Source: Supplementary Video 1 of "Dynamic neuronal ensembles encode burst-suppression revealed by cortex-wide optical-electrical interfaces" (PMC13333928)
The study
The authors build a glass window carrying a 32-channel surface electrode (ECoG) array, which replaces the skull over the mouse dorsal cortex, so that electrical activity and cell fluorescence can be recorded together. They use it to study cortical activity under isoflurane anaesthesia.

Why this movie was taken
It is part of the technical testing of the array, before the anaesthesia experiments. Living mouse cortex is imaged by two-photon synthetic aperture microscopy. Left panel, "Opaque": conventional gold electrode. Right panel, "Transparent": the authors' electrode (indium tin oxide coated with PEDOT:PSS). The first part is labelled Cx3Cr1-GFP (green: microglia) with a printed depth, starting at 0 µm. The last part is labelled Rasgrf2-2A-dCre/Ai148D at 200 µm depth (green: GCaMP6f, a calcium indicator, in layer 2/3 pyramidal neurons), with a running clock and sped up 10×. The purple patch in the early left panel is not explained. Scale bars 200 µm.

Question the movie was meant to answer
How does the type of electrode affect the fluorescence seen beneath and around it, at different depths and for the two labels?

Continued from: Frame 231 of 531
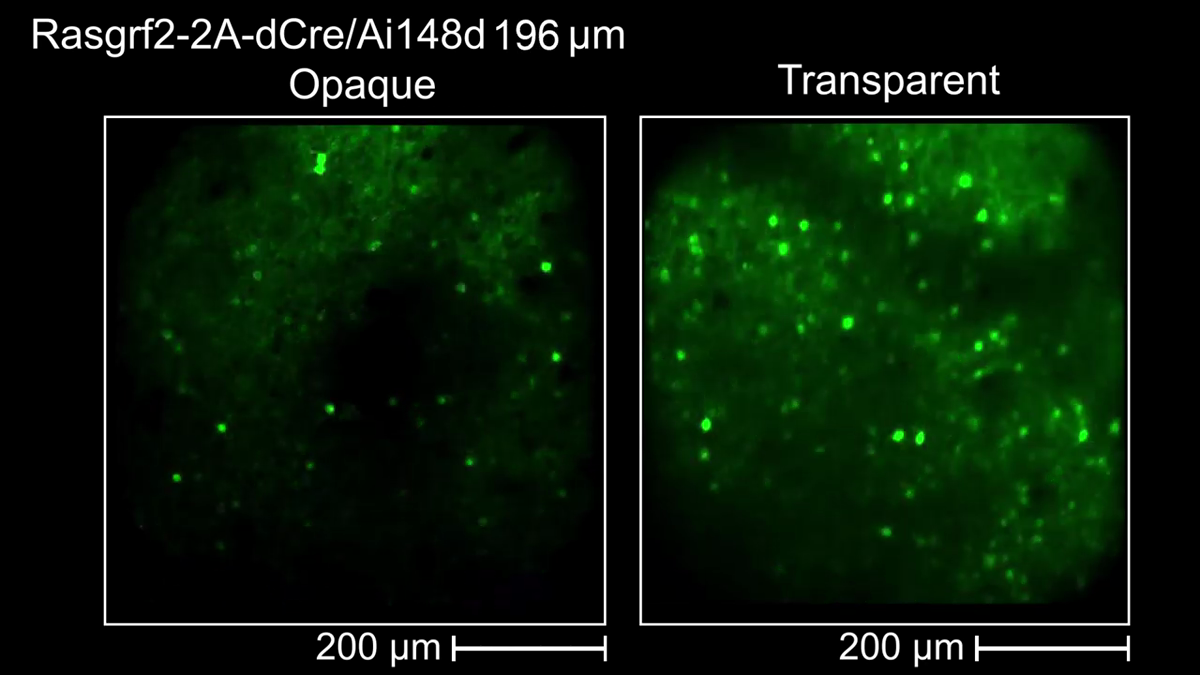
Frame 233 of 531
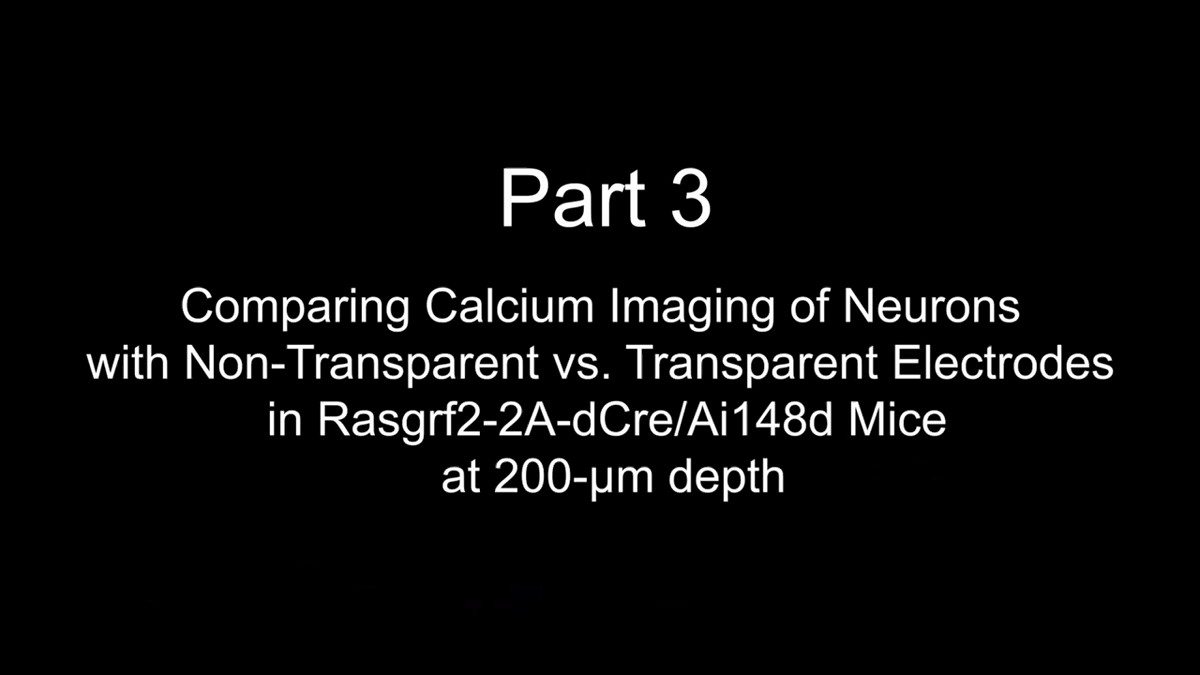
A layer 2/3 pyramidal neuron under the transparent array, or perhaps two side by side, probably undergoes a calcium rise just as the descent ends. Between 196 and 198 µm, bright somata and a star of fine processes, probably basal dendrites, appear where no bright cell stood before, while most neighbouring somata keep their places. A 2 µm step is small compared with a pyramidal soma, usually 10–15 µm across, so refocusing alone explains this poorly. Spikes that also invade the dendrites would light both compartments together, but a single frame cannot show a rise and decay. I said spiking could not be judged while depth changes; this pair of frames offers a tentative exception.

Beside the gold contact, the field goes entirely blank, probably because that clip ended, not because neurons fell silent. The title card now announces calcium imaging at a fixed 200 µm, which removes depth as a cause of brightness changes.

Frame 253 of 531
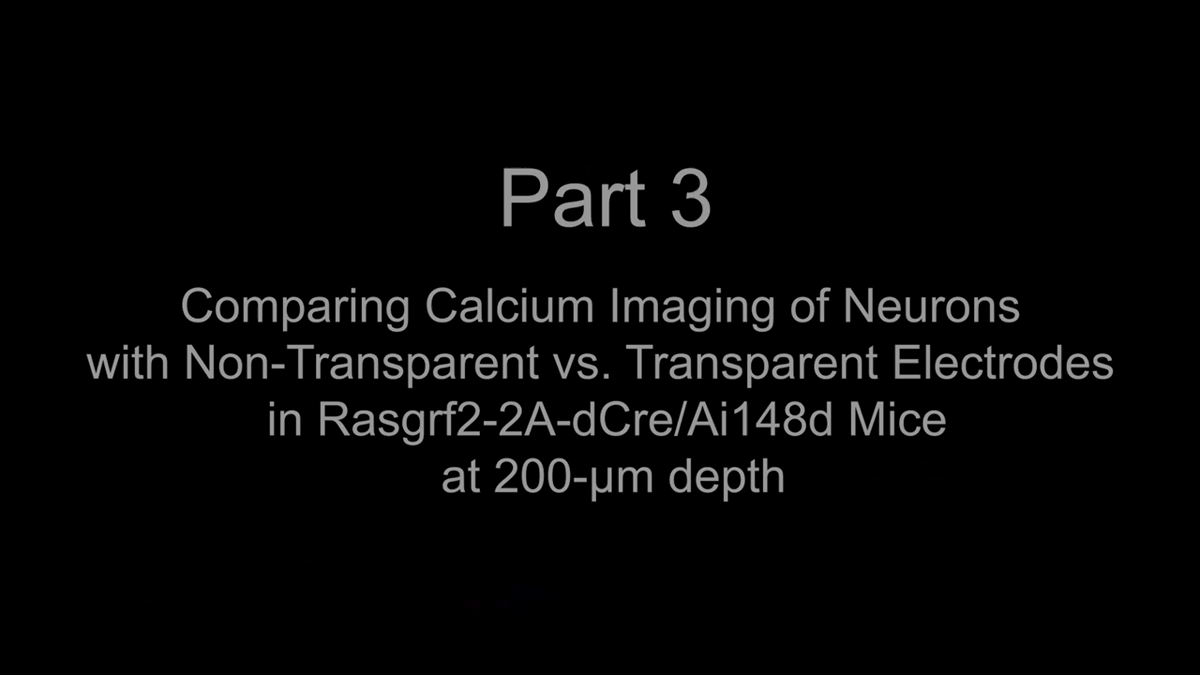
No layer 2/3 neuron is in view: the title card is only dimming, so this interval says nothing about calcium, spiking or either electrode.

I should soften one claim before the recording starts: a nominally fixed 200 µm does not fully remove depth as a cause of brightness changes, because breathing, heartbeat and body movement can shift living cortex by several micrometres. Such movement should displace or dim neighbouring cells together, whereas a calcium transient should brighten a soma, sometimes with its dendrites, while its neighbours stay put. Synchronous firing could also brighten many cells at once, but without shifting their outlines. The tentative calcium rise at the end of the descent needs the same test: cells that brighten and fade repeatedly in place would make that reading more plausible.

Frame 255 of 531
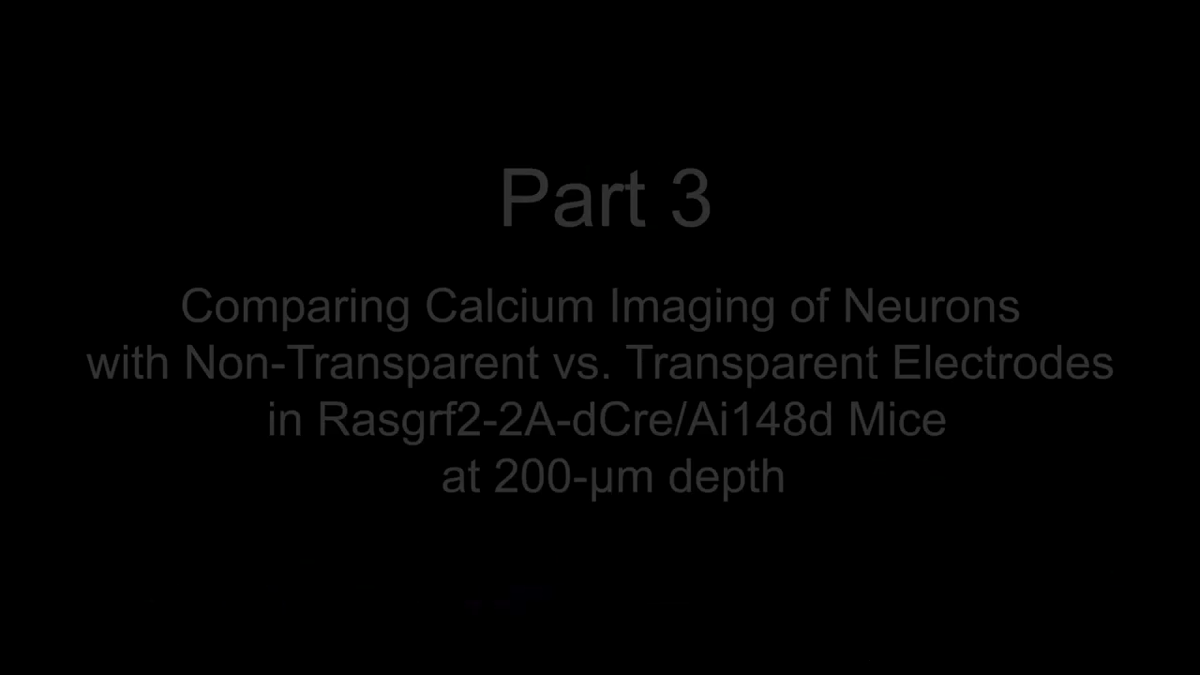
No layer 2/3 neuron has appeared yet. The title card fades almost to black with no tissue behind it, so this interval says nothing about calcium, spiking or either electrode. The faint blocky remnants low in the frame sit on the card itself, which again fits a video leftover.

One more distinction will help once the cells appear. A pyramidal soma that stays bright throughout need not be firing continuously: it may simply hold more GCaMP6f, and in other work steadily bright cells with indicator filling the nucleus are often overloaded or unhealthy. Cells that keep a dark nucleus and brighten only briefly would be better evidence of normal spiking. Beneath a contact, the size of a flash relative to that cell's own resting level will be more informative than raw brightness, because light loss dims both together, although background glow and noise can still hide small transients.

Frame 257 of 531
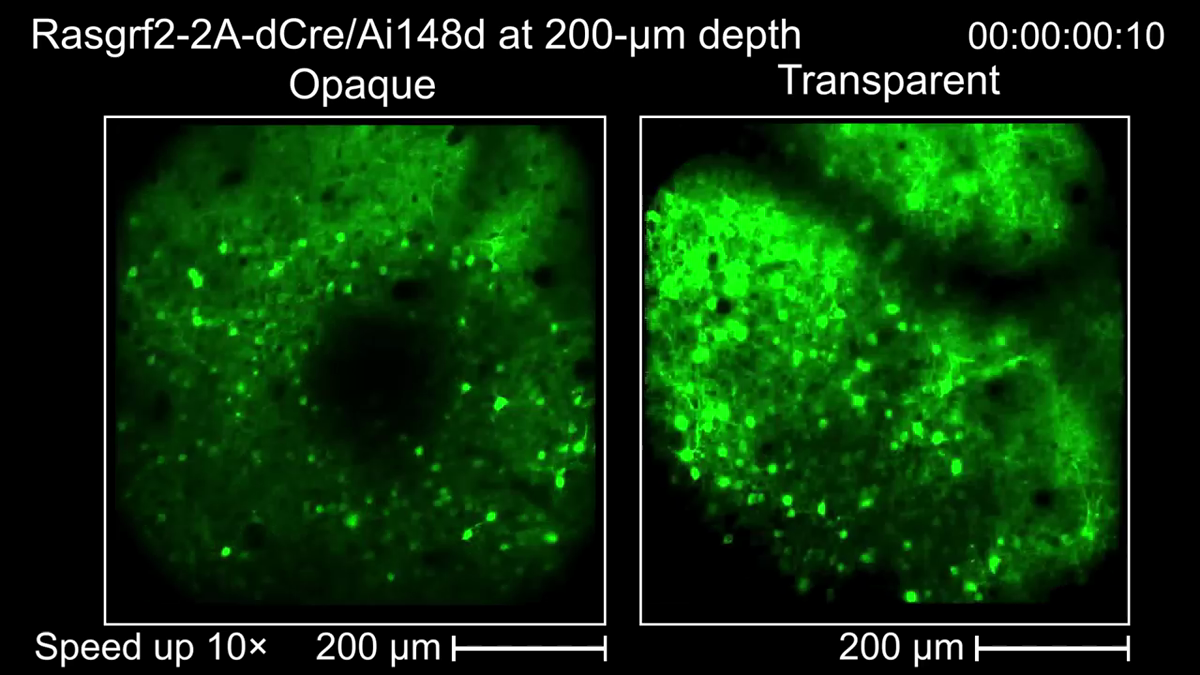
Layer 2/3 pyramidal neurons now appear in both preparations, set in GCaMP6f-labelled neuropil, but this first dimming should not be read as calcium. In one clock step nearly the whole transparent field drops from saturation to resolved somata and fine processes, and the gold field loses about a third of its brightness. These are separate recordings, and even the vessel-shaded band and the gold core darken with them, so a start-up or processing effect is by far the likelier cause.

The somata and vessel holes belong to tissue already crossed in the descent: the transparent field matches best near 163 µm on that scale, the gold field near 120 µm. The 200 µm label therefore uses another zero, and the gold field may lie higher in layer 2/3.

Bright somata lie across much of the transparent field, including its middle, so light reaches neurons there and returns. The gold contact leaves a soft-edged dark core with no clear somata, ringed by visible cells, consistent with blocked light rather than missing neurons. Small dark holes are probably penetrating vessels in cross-section. Repeated flashes are still needed to identify activity.

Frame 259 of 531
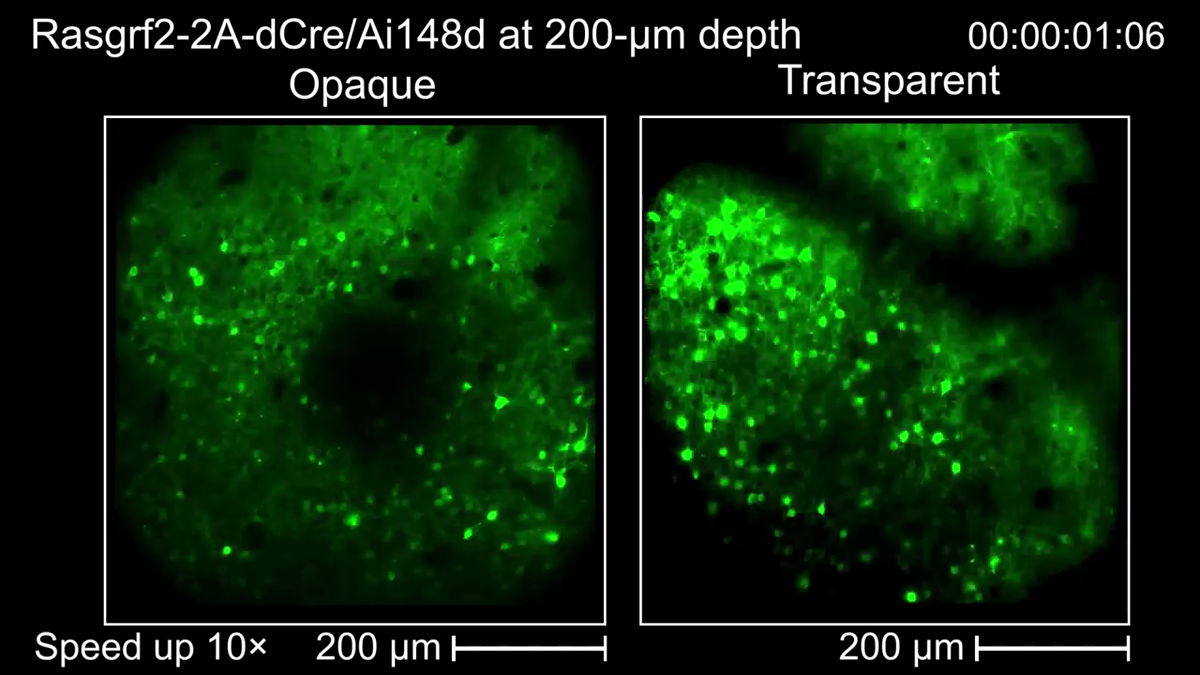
One layer 2/3 neuron probably takes up calcium, while the wider dimming continues for another reason. Near the middle of the transparent field, a soma brightens by about 40% between 0.4 and 1.3 s although the tissue around it is fading, and its neighbours do not shift. A recording-wide change cannot make one cell rise against the trend, so this is the strongest single-cell sign of spiking so far, though its decay is still needed.

The field-wide fade cannot be taken as falling network calcium. Over this 0.8 s the transparent field loses about a third of its light, but the vessel-shaded band, which has almost no signal of its own, loses most of its light. The separately recorded gold field dims over the same steps by about a tenth. A background that settles as recording or processing starts explains all three. Some dendrites fade almost from view while many somata stay bright; real calcium clearance could contribute, since dendrites are known to clear calcium quickly, but it cannot be separated here.

Gold's dark core shows no flashes.

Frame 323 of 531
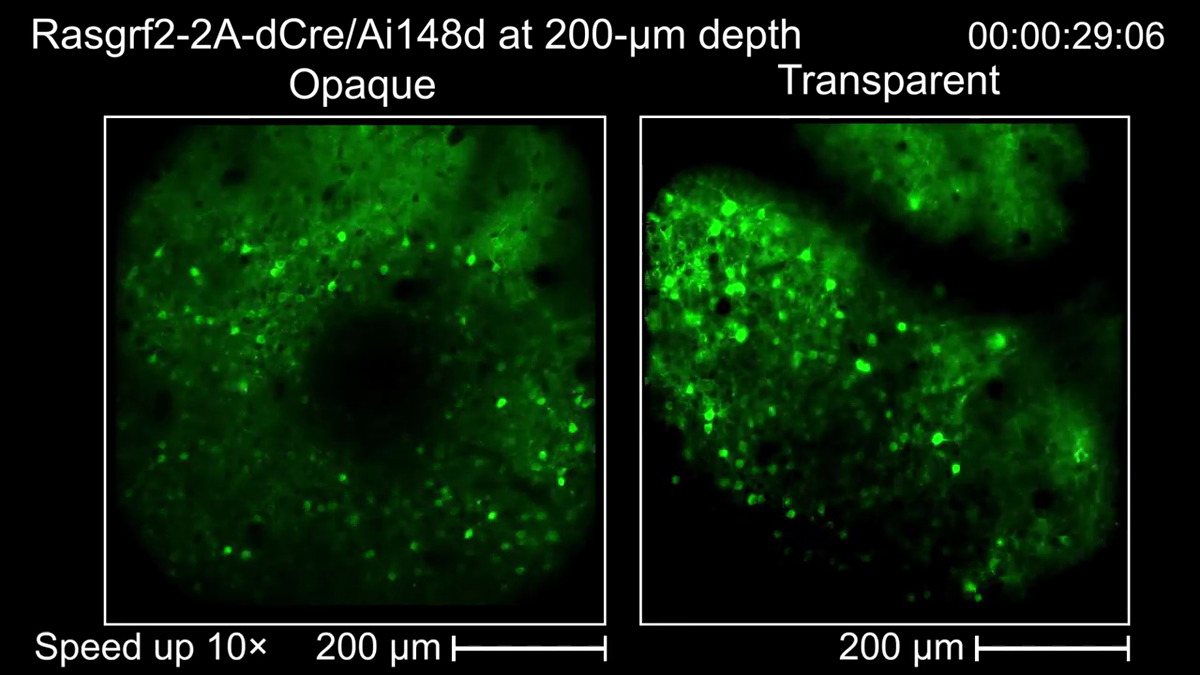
Layer 2/3 pyramidal neurons now show brief, cell-specific calcium rises that fit spiking on a sparse schedule, and the neuropil around them sometimes rises together. Under the transparent array, a neuron beside the vessel-shaded band lights a star of processes, probably basal dendrites, at about 23–24 s; a second, near the field's edge, follows at 24–25 s. Both stars have faded by 29 s. Vessel holes and neighbouring somata keep their places, arguing against movement. Soma and dendrites brightening together suggest a spike burst whose action potentials spread back into the dendrites, though local dendritic spikes could add calcium.

Once the opening glow has settled, neuropil rises across most of the transparent field for about a second around 6.5 s, probably shared input to many axons and dendrites. Around 10 s processes flare mainly across the shaded vessel, so activity can also be regional. The mid-field soma that rose at the start has fallen by half by 6.5 s, supplying the missing decay, and brightens again near 26 s.

Beside the gold contact, a neuron with a long process appears near 6 s and fades by 10 s, and surrounding somata change, but the core stays dark, favouring blocked light.

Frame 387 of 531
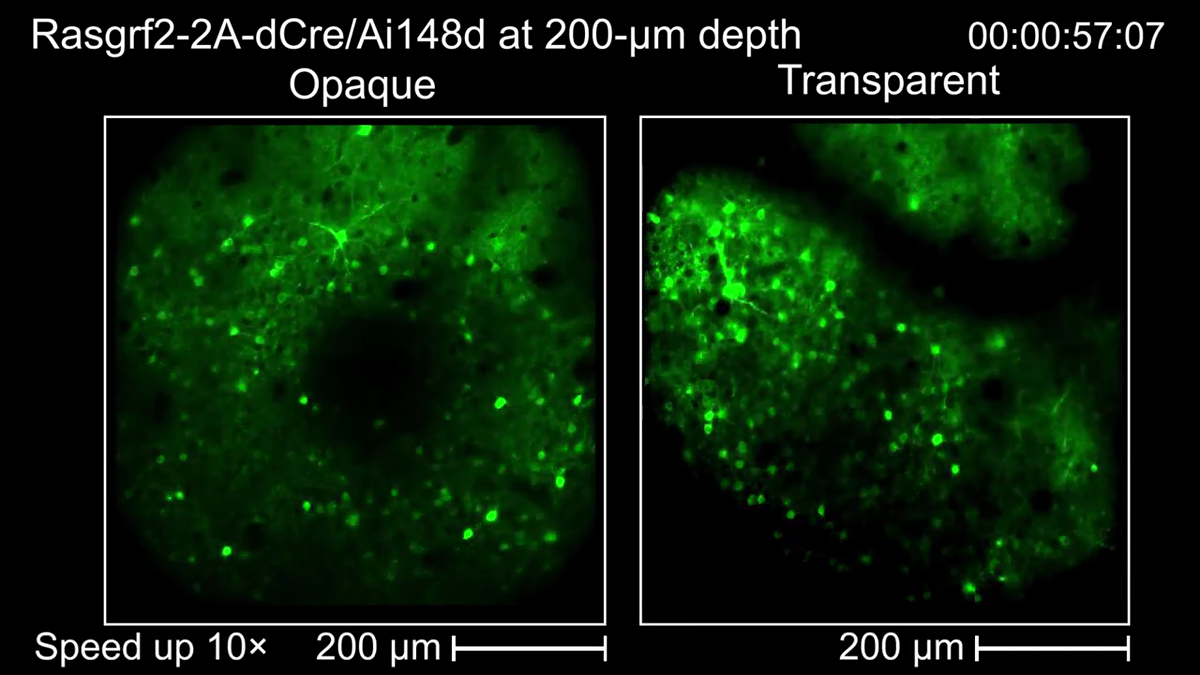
Layer 2/3 neurons under the transparent array now share a population-wide rise as well as firing individually. From about 30 to 32 s neuropil brightens across almost the whole field, including beyond the shaded vessel, while several separated neurons light their dendrites. Vessel holes do not shift and the separately recorded gold field does not rise with it, so movement or processing explains this poorly. Shared input is likely: elsewhere, layer 2/3 neuropil varies together over at least 200 µm, more strongly under light anaesthesia than in quiet wakefulness [PMC5519560]. The mouse's state here is not given. Broad rises return near 39 s and at 46–49 s.

Individual cells still differ. In the crowded region one neuron flares at 31 and 52 s, its neighbour at 34 and 47–48 s, and a third at 57 s. A mid-field neuron with one descending process flares at 31–33 and 46–48 s. Such repetition in place favours spiking, probably in bursts that invade the dendrites. Across the vessel, processes glow several times.

Beside gold, different neurons show dendritic stars near 33, 38–40 and 57 s. A soma in the shadow's outer part brightens near 47 s, but the core stays dark. The surrounding tissue is active; only signal beneath the metal is lost.

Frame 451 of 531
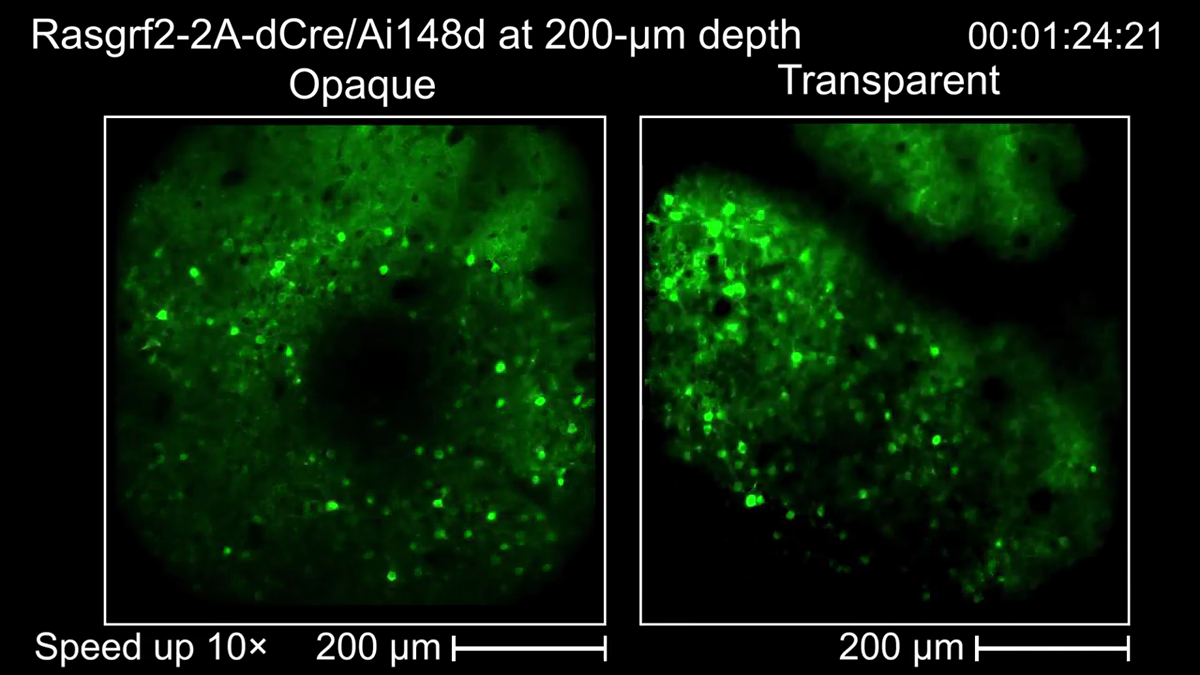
Layer 2/3 neurons under the transparent array keep joining broad rises in neuropil, at 58–61, 73–74 and 75–79 s, separated by quiet spells such as 71 s. During the longest, the neuron bordering the vessel-shaded band that flared at 31 and 52 s lights long radiating dendrites at 76 s, and the mid-field neuron with the descending process flares with it. Vessel holes stay in place, arguing against movement. Shared input could recruit these cells together. Some neurons take part in several rises, but not in all of them.

Decay differs between compartments. The first neuron's dendrites are largely gone by 80 s, while its soma stays bright until about 84 s; the mid-field soma also remains visible at 80 s. GCaMP6f clears faster after brief spiking, so continued or repeated bursts are likely, with faster clearance from the thinner dendrites. The 57 s neuron's process, still visible at 61 s, has been relit: its soma peaks again near 58.5 and 60.7 s, the last time together with a neighbour.

Beside gold, several neurons show dendrites at 80 s and fade by 84 s, while somata below the shadow change independently. The core stays dark.

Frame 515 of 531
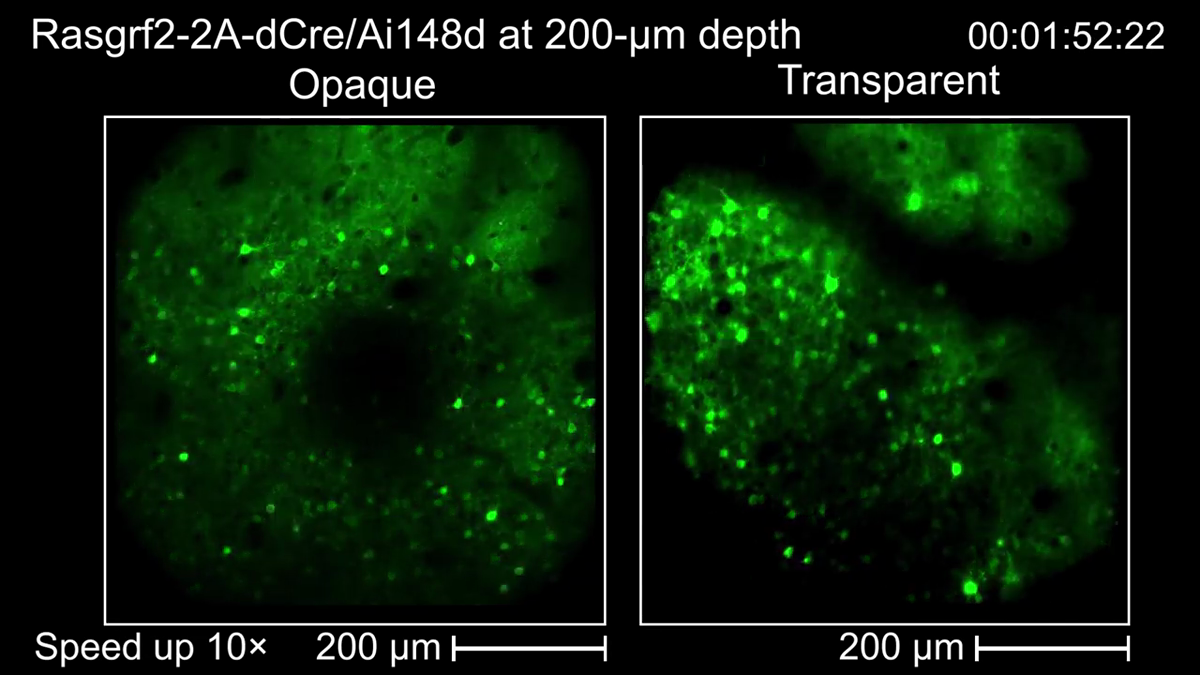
Layer 2/3 pyramidal neurons under the transparent array spike sparsely between further shared rises, and some of the flares come from neurons already seen. The mid-field neuron with the descending process has faded by 89 s, when a signal beside a vessel hole brightens. At 98–100 s another neuron lights its dendrites to both sides, as it did at 31 s. At 103 s the descending process glows again, so this is the same mid-field neuron that flared at 46–48 and 76 s. The 98–100 s neuron's soma was visible before and after, so a persistently bright soma can still respond, and my caution about overloaded cells does not fit every such cell.

Neuropil rises over most of the field at 102–103, 106 and 110–112 s. In the last of these the two neighbouring neurons of the crowded region flare one after the other, at about 111 and 112 s, and several separated neurons are bright at 113 s. Shared input is likely, although each neuron keeps its own timing. Across the vessel, two blurred, soma-sized signals brighten, so activity there is not limited to processes.

Around gold, different somata flare, including one at the shadow's margin by 113 s, while the core stays dark, again consistent with blocked light.

